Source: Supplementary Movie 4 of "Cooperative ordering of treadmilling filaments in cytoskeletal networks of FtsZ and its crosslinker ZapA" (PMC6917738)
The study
The authors rebuild part of the bacterial cell division machinery from purified proteins on a flat supported lipid bilayer, with no cells present. FtsZ, a tubulin homologue, is held on the membrane by its anchor FtsA and forms treadmilling filaments when ATP and GTP are supplied. They test how the FtsZ-binding protein ZapA affects the filaments and their network.

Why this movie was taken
It is a fluorescence recovery after photobleaching (FRAP) experiment, used to measure FtsZ turnover. Left: FtsZ with FtsA, no ZapA. Right: the same with 6 µM ZapA. Cyan is fluorescently labelled FtsZ (1.5 µM, about 30% labelled; which dye was used here is not stated); FtsA (0.5 µM) and ZapA are not seen. TIRF microscopy shows only fluorescence near the membrane. The pattern was left about 15 min to reach steady state, then a small area was bleached with a strong laser. The exact bleach frame and site are not stated. Frames are about 0.11 s apart; the printed clock runs from 0 to 16.39 s. Scale bar 10 µm.

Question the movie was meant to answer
How does FtsZ fluorescence in the bleached area change over time, and how do the two conditions compare?

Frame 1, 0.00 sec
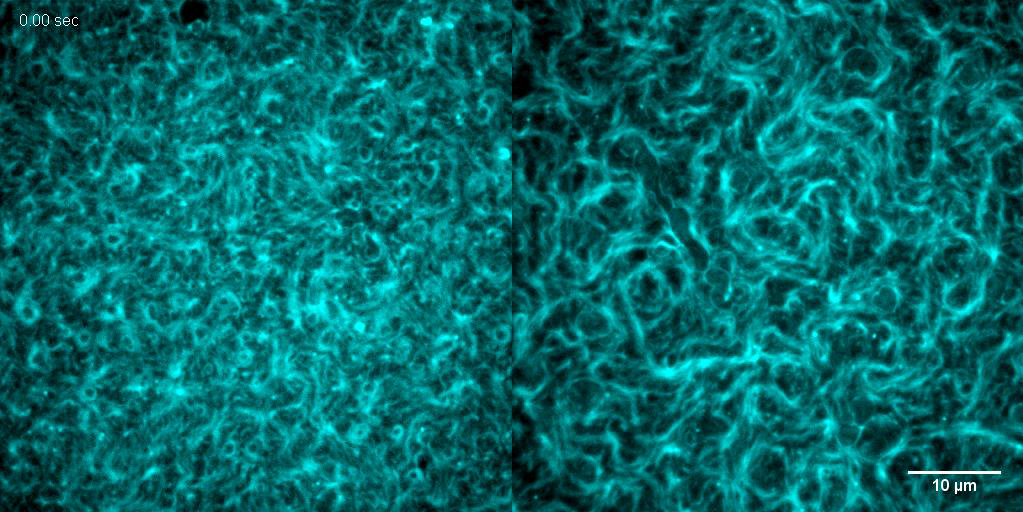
FtsZ is polymerising here on a bare lipid bilayer. FtsA, which binds ATP and inserts in the membrane, tethers FtsZ filaments to the surface. From other work, FtsZ subunits join at one filament end, and GTP hydrolysis promotes their loss from the other. The filament therefore treadmills: the polymer appears to move while each subunit stays put until it leaves. ZapA, a tetramer in other studies, can bridge neighbouring filaments and align them.

Both networks look intact and densely assembled, as expected after 15 min of approach to steady state. Without ZapA, FtsZ forms a fine, crowded mesh of short curved bundles and many small rings, roughly 1–2 µm across. With ZapA, FtsZ gathers into longer, more continuous bundles that sweep around wider swirls and leave emptier membrane between them, consistent with crosslinking. The elongated dark gap in the ZapA network has irregular edges and is probably a membrane defect; I see no clear bleached spot in either field.

A single frame cannot show treadmilling or exchange. Bleaching will destroy the dye but should leave the filaments in place, so returning signal will mainly report unbleached FtsZ replacing bleached subunits. The test is whether ZapA's bundling also slows that turnover.

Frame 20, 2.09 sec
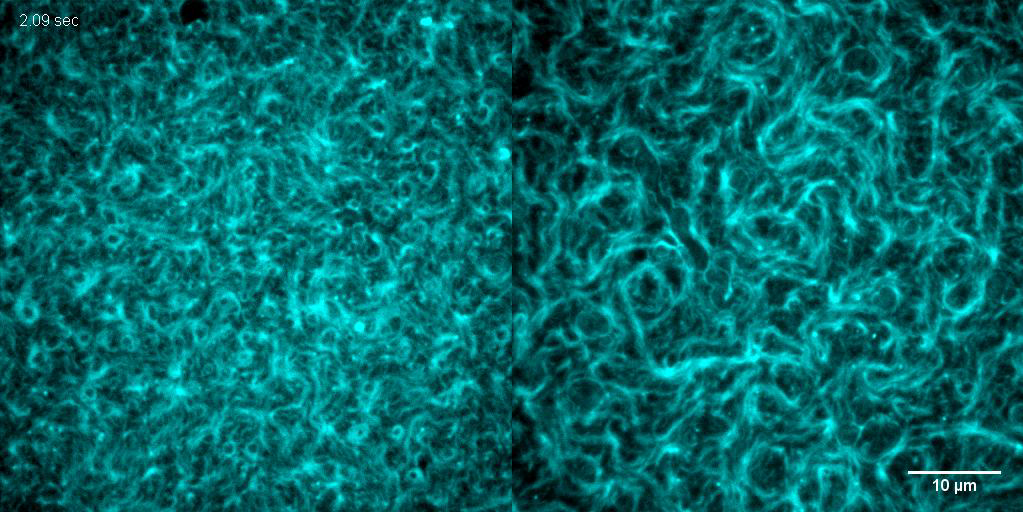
Both FtsZ networks keep their architecture over these two seconds, as expected for a steady state in which subunits can turn over without rebuilding the pattern. Without ZapA, the small rings and curved bundles can still be matched one to one. With ZapA, the long bundles and swirls stay in register. In a related membrane-anchored FtsZ system, filaments treadmill at about 25–60 nm per second (PMC5979038), so filament ends would advance only about 0.1 µm here, close to the limit of what these frames can show. The lack of visible flow is therefore not evidence of stalled filaments or of ZapA slowing them.

The elongated gap in the ZapA network also keeps its outline, and its thin bordering filaments change no more than bundles elsewhere. Its interior is smooth and evenly dim, not the darkest place in the field. That stability fits a fixed membrane defect, but a flat piece of membrane lying on the bilayer, edged by FtsZ, would look the same.

I see no bleached area in either field, so recovery cannot be judged yet.

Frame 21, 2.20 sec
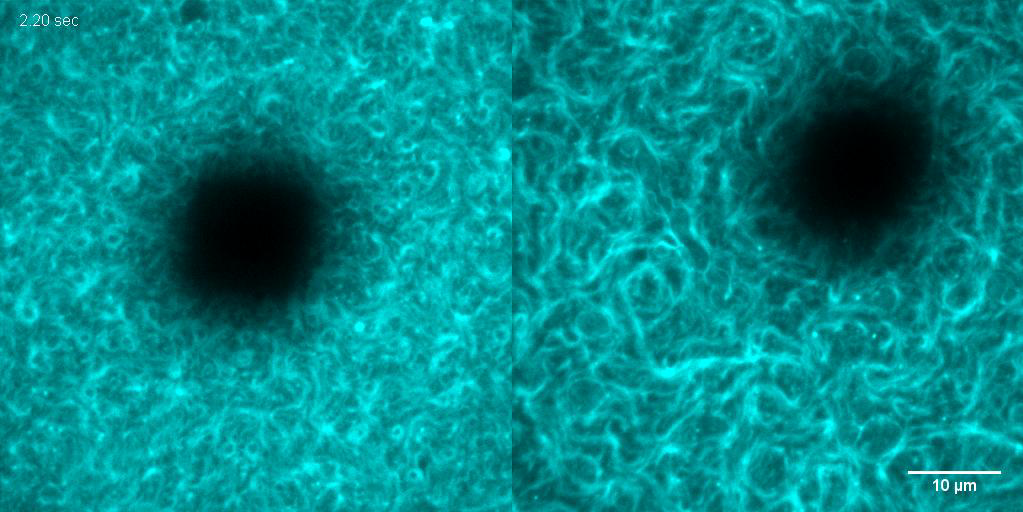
The laser has now destroyed the dye on FtsZ in one patch of each network, within a single 0.11 s step. The dark core is roughly 14 µm across, and the dimming is still about half at a diameter of 20 µm. FtsZ filaments could not disassemble over so wide an area that quickly, so the polymer is probably still there but invisible. At the graded rims, bundles dim gradually into the patch instead of ending or pulling back, and the surrounding rings without ZapA and swirls with it keep their positions. The hazier surroundings are not FtsZ recruitment: the display resets black to the darkest point of each frame, so the bleached core unmasks smooth signal that already lay between the bundles.

Both cores have lost nearly all visible filament contrast, giving a similar baseline. Treadmilling at tens of nanometres per second would need minutes to cross the patch from its edge. If signal returns throughout within seconds, unbleached FtsZ must be arriving from solution and joining filaments already in place. No recovery is visible yet.

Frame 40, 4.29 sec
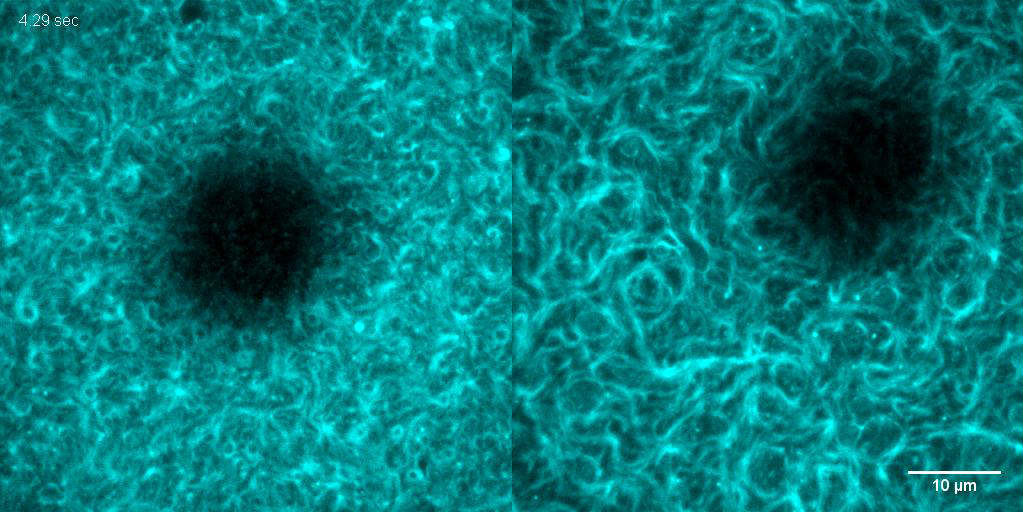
Unbleached FtsZ has entered the bleached networks and already restored about a quarter of the lost signal in only 2 s, although the display, still black at each frame's darkest point, makes the cores look almost empty. Without ZapA, faint specks emerge across the core, clear from about 3.3 seconds and more numerous by 4.29. With ZapA, faint curved strands appear inside the patch. Both kinds of structure lie where FtsZ was densest before the bleach, as expected if subunits join filaments that survived it.

The recovered fraction is the same from the centre to the rim, and the patch keeps its shape, so the supply is mainly from solution. Treadmilling would cover only about 0.1 µm in this time, and slow diffusion along the membrane should favour the rim. Free FtsZ should diffuse across 14 µm within seconds, so exchange at the filaments probably sets much of the pace. The signal between bundles returns no faster than the bundles, so it is probably mostly membrane-bound FtsZ too fine to resolve.

Recovery is about 27% without ZapA and 22% with it, so bundling does not block exchange; so small a difference in one recording of each cannot rank the rates.

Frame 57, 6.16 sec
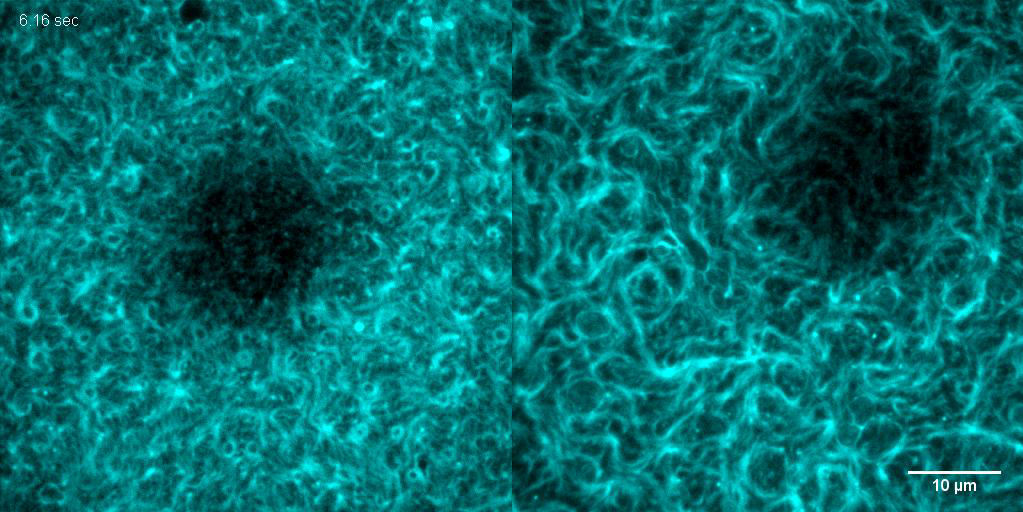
FtsZ keeps replacing its bleached subunits throughout both patches. Without ZapA, specks multiply and strengthen across the core while holding their positions for two seconds or more. That favours subunits bound to membrane-anchored filaments over molecules drifting along the bilayer. With ZapA, the faint strands become clearer curved bundles that run through the patch much like the network before bleaching. In both conditions the returning pattern retraces the old one, so the filaments probably survived as scaffolds while their subunits were exchanged.

The contrast between specks and strands probably reflects organisation. Each bundle likely contains many short, staggered filaments, so growing ends lie all along its length. ZapA's alignment would make new subunits trace lines, whereas in the finer mesh only the densest points stand out as dots.

About 4 s after bleaching, nearly half of the lost signal is back: roughly 45% without ZapA and 40% with it. The cores look darker than that because the display still sets its black level inside them. Turnover therefore takes several seconds in both networks. ZapA clearly permits exchange, and its clearer strands do not mean faster exchange, because concentrated bundles are simply easier to see.

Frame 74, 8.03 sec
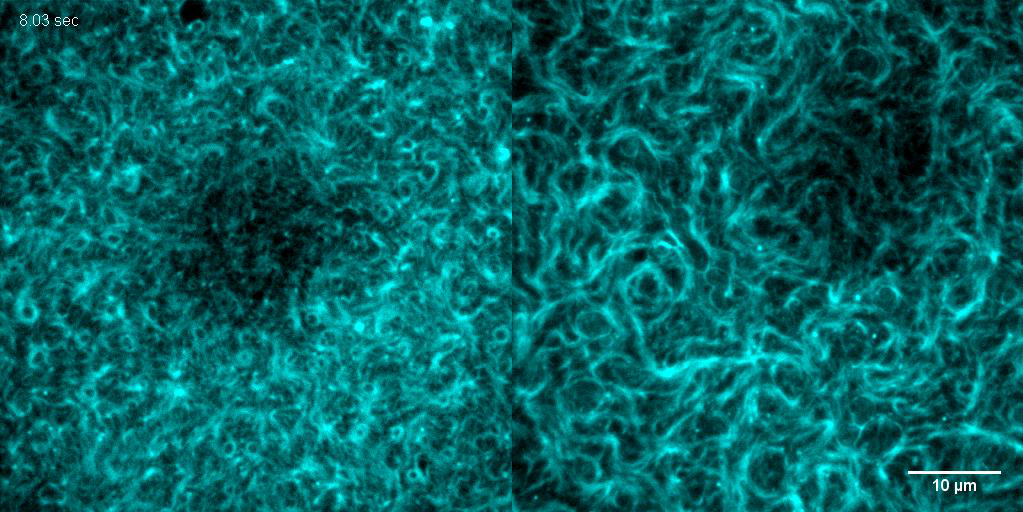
FtsZ turnover has now refilled much of both patches: about 6 s after bleaching, some 60–65% of the lost signal is back without ZapA and 55–60% with it. The half-way point fell about 4–5 s after bleaching without ZapA and roughly half a second later with it. The core without ZapA is changing from separate specks into a grainy mesh with short curved pieces. At typical treadmilling speeds each filament would have added only about 0.2 µm of unbleached polymer, so the mesh probably comes from many short new stretches on neighbouring filaments overlapping and blurring together. Filament breakage and rejoining could also contribute.

With ZapA, bundles inside the patch brighten in place, and several can now be followed into the unbleached swirls outside. ZapA's crosslinks therefore appear to preserve the bundle's layout while letting its FtsZ subunits come and go. The pocket that stays darkest was already a sparse gap between bundles before the bleach, so it does not mark slow exchange.

Recovery is gradual in both conditions, with no sudden phase. ZapA causes no obvious slowing; the small lag comes from one patch of each and could reflect the particular field.

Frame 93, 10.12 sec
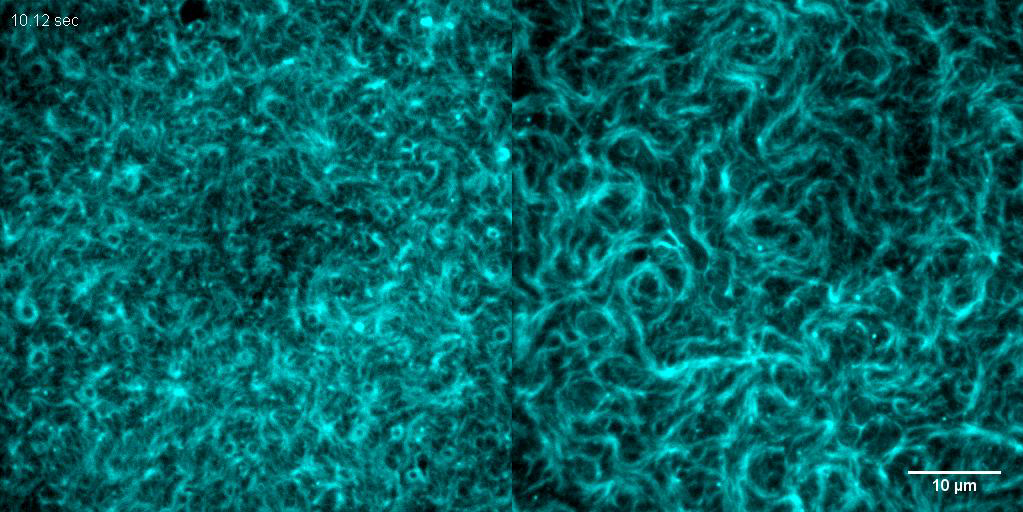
FtsZ has now exchanged about three quarters of its bleached subunits, some 8 s after bleaching, making the surviving network readable in both patches. Without ZapA, the isolated specks are merging into a continuous mesh of short curved bundles, and only the core stays clearly dim. With ZapA, wavy bundles across the patch brighten where they lie and join the outer swirls.

This pace hints at filament size. For a related membrane-anchored FtsZ, a residence time of about 11.5 s and treadmilling at 34 nm per second gave filaments of roughly 0.4 µm (PMC5979038). Similar numbers here would again mean filaments of a few hundred nanometres. Bundles several micrometres long would then be many short filaments in overlap, which ZapA could hold together without trapping their subunits.

The darkest pocket with ZapA persists while neighbouring bundles recover, as expected for the sparse gap that lay there before the bleach. ZapA's patch trails slightly, at about 70–74% against 75–77%, too little to rank the rates from one recording of each.

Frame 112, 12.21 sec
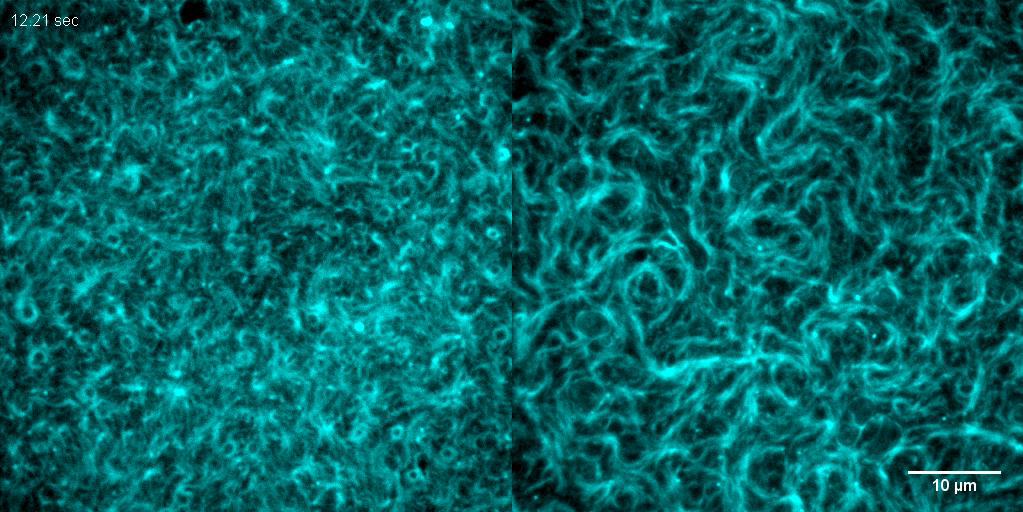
About 10 s after bleaching, FtsZ has replaced over 80% of its bleached subunits in both networks. Without ZapA, short curved bundles fill in across the core, leaving only a mild, patchy dimness. The gain is gradual and spread through the interior, with no front moving in from the rim, so exchange with solution still explains it best. Such extensive return also argues against a large fraction of FtsZ being locked in static polymer.

With ZapA, the bundles keep their layout but continue to brighten over these two seconds, by about as much as the mesh without ZapA. They already blend with the swirls outside the patch, and the remaining dark spaces resemble ordinary gaps between bundles, which hides the remaining deficit. ZapA probably bridges neighbouring filaments without blocking subunit addition or GTP-driven loss.

FtsZ rings in living E. coli recover with a half-time of about 8.4 s (PMC6193997). Turnover here is on the same scale, a little faster, with or without ZapA; these fields alone cannot rank the two conditions.

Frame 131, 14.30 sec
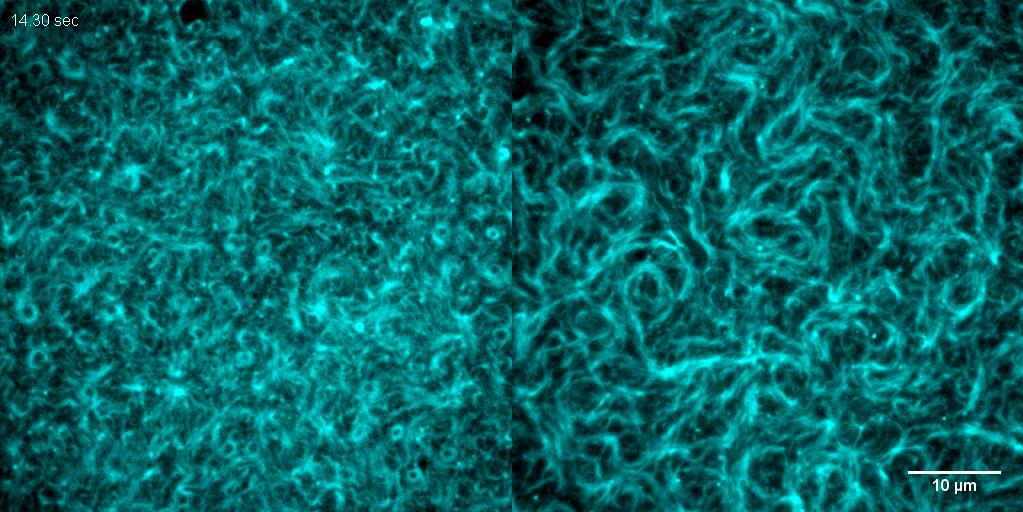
FtsZ turnover is probably continuing at its steady rate, but the visible recovery is slowing about 12 s after bleaching, when roughly 90% of the lost signal has returned in both networks. As bleached subunits become scarcer, incoming FtsZ increasingly replaces subunits that are already bright, so exchange adds less net signal. Bleached FtsZ that leaves is diluted into the solution pool and rarely returns.

Without ZapA, the core still gains about 5%: short curved bundles and a few small rings stand out a little better, while patches between them remain dim. Those rings show signal around much of their circumference, which fits many short filaments exchanging all around the ring better than one long filament refilling from a single end. The remaining dimness could be unexchanged FtsZ or simply thinner mesh.

With ZapA, the bundles and swirls hold their layout and gain slightly more, about 6–8%, as expected for a patch that was a little behind. The gain is hard to see because strong bundles already stand out from wide gaps. Neither network has reached a plateau.

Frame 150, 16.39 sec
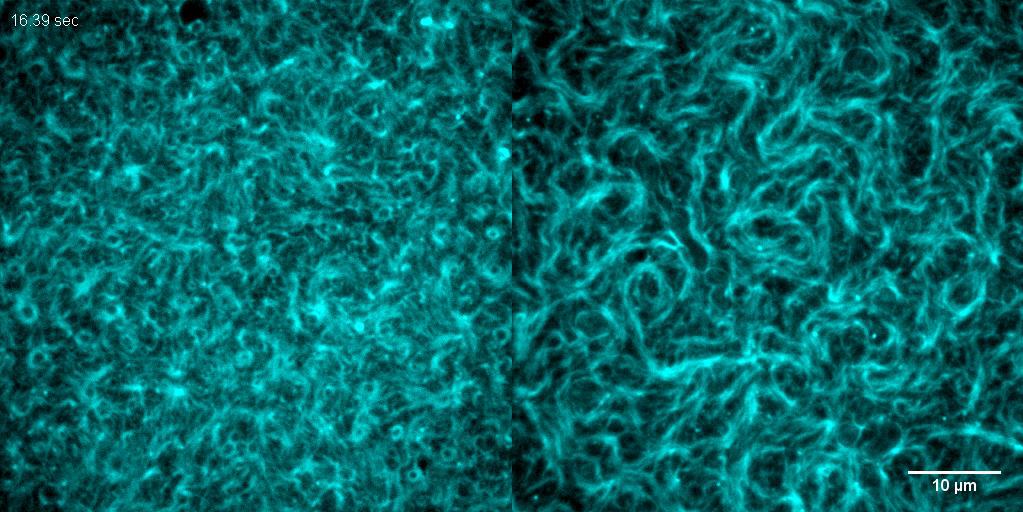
FtsZ recovery is slow but not finished about 14 s after bleaching: both networks have regained roughly 93% of the lost signal and still rise by 3–4% over these two seconds. Most bleached subunits have been replaced, while turnover continues unseen between equally bright molecules. Without ZapA, the short bundles and rings keep their places and the former core is nearly continuous with its surroundings, apart from a few dim patches that could be residual bleached polymer or thinner mesh. With ZapA, bundles and swirls stay matched one to one, and the bleached area can no longer be told from ordinary gaps.

The movie therefore separates two timescales: subunits turn over within seconds, while the network's layout largely persists through that replacement. ZapA strongly changes the layout but causes no obvious slowing of exchange. In living E. coli, excess ZapA likewise altered filament arrangement without changing treadmilling speed (PMC12754632). Its crosslinks are probably transient: in a companion bleaching movie of labelled ZapA, half of the signal returns in about a second, faster than FtsZ here. One patch per condition cannot exclude a modest rate difference or a small immobile fraction; repeated experiments could.

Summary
Purified FtsZ forms filaments that FtsA holds on a lipid bilayer. In related work, subunits join one filament end and leave the other after GTP hydrolysis, so filaments treadmill. Without ZapA, FtsZ formed a fine mesh of short curved bundles and 1–2 µm rings. With ZapA, which probably crosslinks neighbouring filaments, longer bundles swirled around emptier membrane. Both layouts stayed stable from 0 to 2.09 s.

At 2.20 s the laser destroyed the dye in a patch of each network, with a dark core roughly 14 µm across. Unbleached FtsZ then returned by the same fraction from centre to rim, so it probably came mainly from solution. Specks (without ZapA) and faint strands (with ZapA) appeared by 4.29 s, retracing the network present before bleaching. A mesh and bundles were readable at 8.03 s, over 80% of the lost signal was back by 12.21 s, and about 93% at 16.39 s. Subunits turned over within seconds while the larger pattern largely persisted.

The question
The movie answers most of this. FtsZ fluorescence in the bleached area falls to near black at 2.20 s in both conditions, then rises smoothly. The display sets black to each frame's darkest point, so the early cores look emptier than they are. Corrected against unbleached network, recovery without and with ZapA is about 27% and 22% at 4.29 s, 48% and 43% at 6.16 s, 64% and 59% at 8.03 s, 85% and 82% at 12.21 s, and 93% in both at 16.39 s, still rising slightly. Half of the signal returns after about 4–5 s, roughly half a second later with ZapA. Most FtsZ is therefore exchangeable in both networks, and ZapA strongly changes layout without obviously slowing turnover. One patch per condition cannot show whether the small lag is real or exclude a small immobile fraction; repeated experiments are needed.

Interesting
FtsZ returned as specks without ZapA but as strands with it (4.29–6.16 s). Both retraced the old network, so the specks are probably the densest points of a surviving fine mesh, while ZapA lines filaments up into visible strands. I am fairly sure of the retracing, less of the role of growing ends. Sparse single-molecule labelling could map where subunits join and how long they stay.

ZapA bundles regained signal where they lay, joining unbleached swirls (8.03–16.39 s). Transient crosslinks could preserve the layout while FtsZ is replaced. In a companion bleaching movie of labelled ZapA, half of the signal returns in about a second, several times faster than FtsZ here, which supports this; unbound ZapA may contribute to that return. Bleaching both proteins in the same bundle would compare them directly.

With ZapA, a few thin, smooth loops several micrometres wide stand apart from the ragged bundles, and an elongated gap with an evenly dim interior keeps its outline before the bleach (0.00–2.09 s). FtsZ may outline attached vesicles, flat pieces of membrane or membrane defects. I am unsure. A lipid dye imaged with FtsZ would separate these possibilities.

